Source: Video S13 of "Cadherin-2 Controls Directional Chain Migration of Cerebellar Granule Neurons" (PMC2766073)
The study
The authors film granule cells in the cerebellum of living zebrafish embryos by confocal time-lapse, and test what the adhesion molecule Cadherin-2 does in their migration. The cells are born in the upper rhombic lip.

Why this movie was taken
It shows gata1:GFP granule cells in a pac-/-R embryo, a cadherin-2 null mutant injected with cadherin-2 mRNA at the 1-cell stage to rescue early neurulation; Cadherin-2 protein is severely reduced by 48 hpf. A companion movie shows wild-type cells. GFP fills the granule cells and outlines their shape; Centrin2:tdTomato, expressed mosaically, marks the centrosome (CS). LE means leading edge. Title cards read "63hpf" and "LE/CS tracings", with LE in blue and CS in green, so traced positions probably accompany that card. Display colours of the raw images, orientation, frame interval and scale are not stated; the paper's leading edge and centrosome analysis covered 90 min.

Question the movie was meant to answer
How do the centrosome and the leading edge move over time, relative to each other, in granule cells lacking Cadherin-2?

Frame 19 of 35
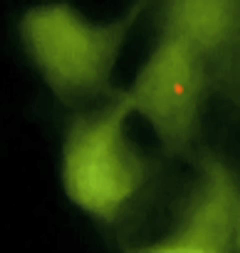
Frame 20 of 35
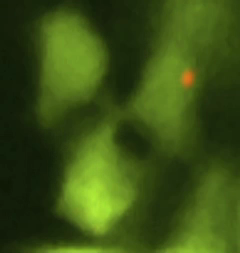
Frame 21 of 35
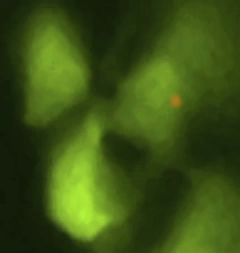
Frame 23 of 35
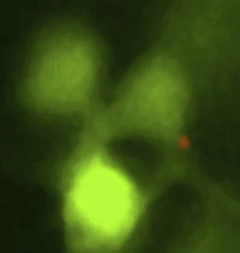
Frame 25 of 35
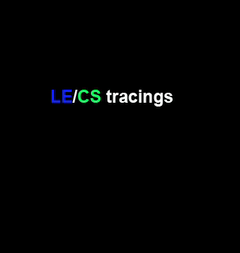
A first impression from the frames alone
Centrosome reaches the base of the putative leading process, then falls back in one step while the process persists. Frames 20, 21 and 23 show the Centrin2:tdTomato focus moving from the soma margin to the root of the faint extension. The earlier notes record that at frame 24 (not in these sheets) it lies back at the opposite margin after the largest step of the sequence, with the extension still present. In migrating neurons the forward centrosome usually precedes the soma, so an advance the soma does not follow suggests that forward transport works and retention fails. Inference: microtubules may be captured near the front but not held there when Cadherin-2 is low.

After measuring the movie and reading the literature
Centrosome nears process base, then jumps back
In one young zebrafish brain cell lacking Cadherin-2, the centrosome slides to the base of the cell's front process over three frames and is back at the rear one frame later, while the process stays; the paper draws this track and already proposes that the centrosome is poorly anchored.

A migrating granule cell usually carries its centrosome ahead of the nucleus, toward the leading process. The first reader saw, in a Cadherin-2-deficient cell, a centrosome that reaches the process base and falls back in one frame.

That is what the pixels show, once, in the single mutant cell available. The movie holds six time points, then the same six with the authors' tracing. One red focus is present throughout. Over frames 20-23 it slides down the right flank of the soma and at frame 23 sits outside the soma contour at the root of the faint extension. At frame 24 it is 54 px back, about one soma diameter relative to the soma. The step survives subtraction of either neighbouring cell (53-73 px), so it is not drift. Relative to those neighbours the soma hardly advanced, which supports the first reader. The extension remains and the authors' leading-edge trace moves outward. The focus returns along the same flank, and the soma reshapes, so partial rotation remains possible in one 2D view.

Whether missing Cadherin-2 is the cause is untested: there is no second mutant movie, no rescue, and no microtubule, nuclear or depth label. The one wild-type cell cuts both ways. It reverses at least as often (4-5 of 7 turns above 130 degrees, against 2 of 4), which meets part of the first reader's refutation criterion. Its steps are smaller relative to the soma (at most 0.64 diameters), and its focus stays beyond the soma contour in the last four frames, against one frame in the mutant. But Fig 8H plots a wild-type centrosome step of about -9 um, while the plotted mutant stays within about 2.3 um.

The source paper already has this. It cites this movie for centrosome steps independent of, often opposite to, the leading edge (7/18 same direction, against 13/17 in wild type; three cells each), finds the mutant centrosome at the rear about as often as at the front, and proposes that front Cadherin-2 stabilizes the centrosome through microtubules, with impaired anchoring without it. In mouse interneurons with cadherin blocked, the centrosome moves from one nuclear pole to the other. Normal granule cells do not always keep it ahead of the nucleus.

What is left is a narrower split: transport intact, retention failing. It fits this one cell but rests on one approach and one return. I judge the observation real, the interpretation an untested refinement of the authors' anchoring model, and the interest low.

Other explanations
(1) Ordinary back-and-forth centrosome motion, sampled coarsely. For: WT turns 4-5 of 7 above 130 degrees; WT step about -9 um in Fig 8H. Against: soma-relative step smaller in the one WT cell, and no return into the soma in its last 4 frames. 0.35. (2) Soma or nuclear rotation. For: axis tilt and a new left lobe at frame 24. Against: focus lies outside the soma at 23, its bearing changes about 90 degrees (from a check offsets), more than the axis tilt, and the extension root stays. No nuclear label. 0.15-0.2. (3) A second cell's centrosome, or a focus swap in depth. For: dimmer at 23 (64, against 93 at 24); z handling not stated for this clip. Against: one focus in every frame, traced by the authors as one object. 0.05-0.1. (4) Drift, tracking or splice artefact: the step survives subtraction of two neighbours and raw and traced copies agree within about 3 px. Below 0.03.

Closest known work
Nearest: PMC2766073 (source, opened): same cell, same track, same anchoring hypothesis; left as new is only the split between transport and retention. PMC4522564 (opened): mouse MGE interneurons with cadherin blocked or N-cadherin ablated show fast, large centrosome movements from one nuclear pole to the other, and N-cadherin substrate stabilizes the centrosome; differs in species, neuron type and culture. PMC7523180 (review, opened): DN-cadherin disrupts centrosome dynamics in interneurons. PMC3728923 (review, opened): in normal granule cells and zebrafish tegmental hindbrain neurons the centrosome does not consistently lead the nucleus (citing Umeshima 2007, Distel 2010). Not openable: PMC3858641 (Luccardini 2013), PMC2000450 (Umeshima 2007).

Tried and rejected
Second-spot swap: no second red focus. Drift: phase correlation was unstable, so two neighbour cells were used instead; the step survives. My first-draft objection that the soma followed the advance: withdrawn in large part, since the soma kept its height relative to the neighbours. Darkest-gap landmark: failed, it jumped between gaps. Equal reversal frequency in wild type went against the first reader. Matching S13 to a cell in Fig 8H/I: not possible with confidence.

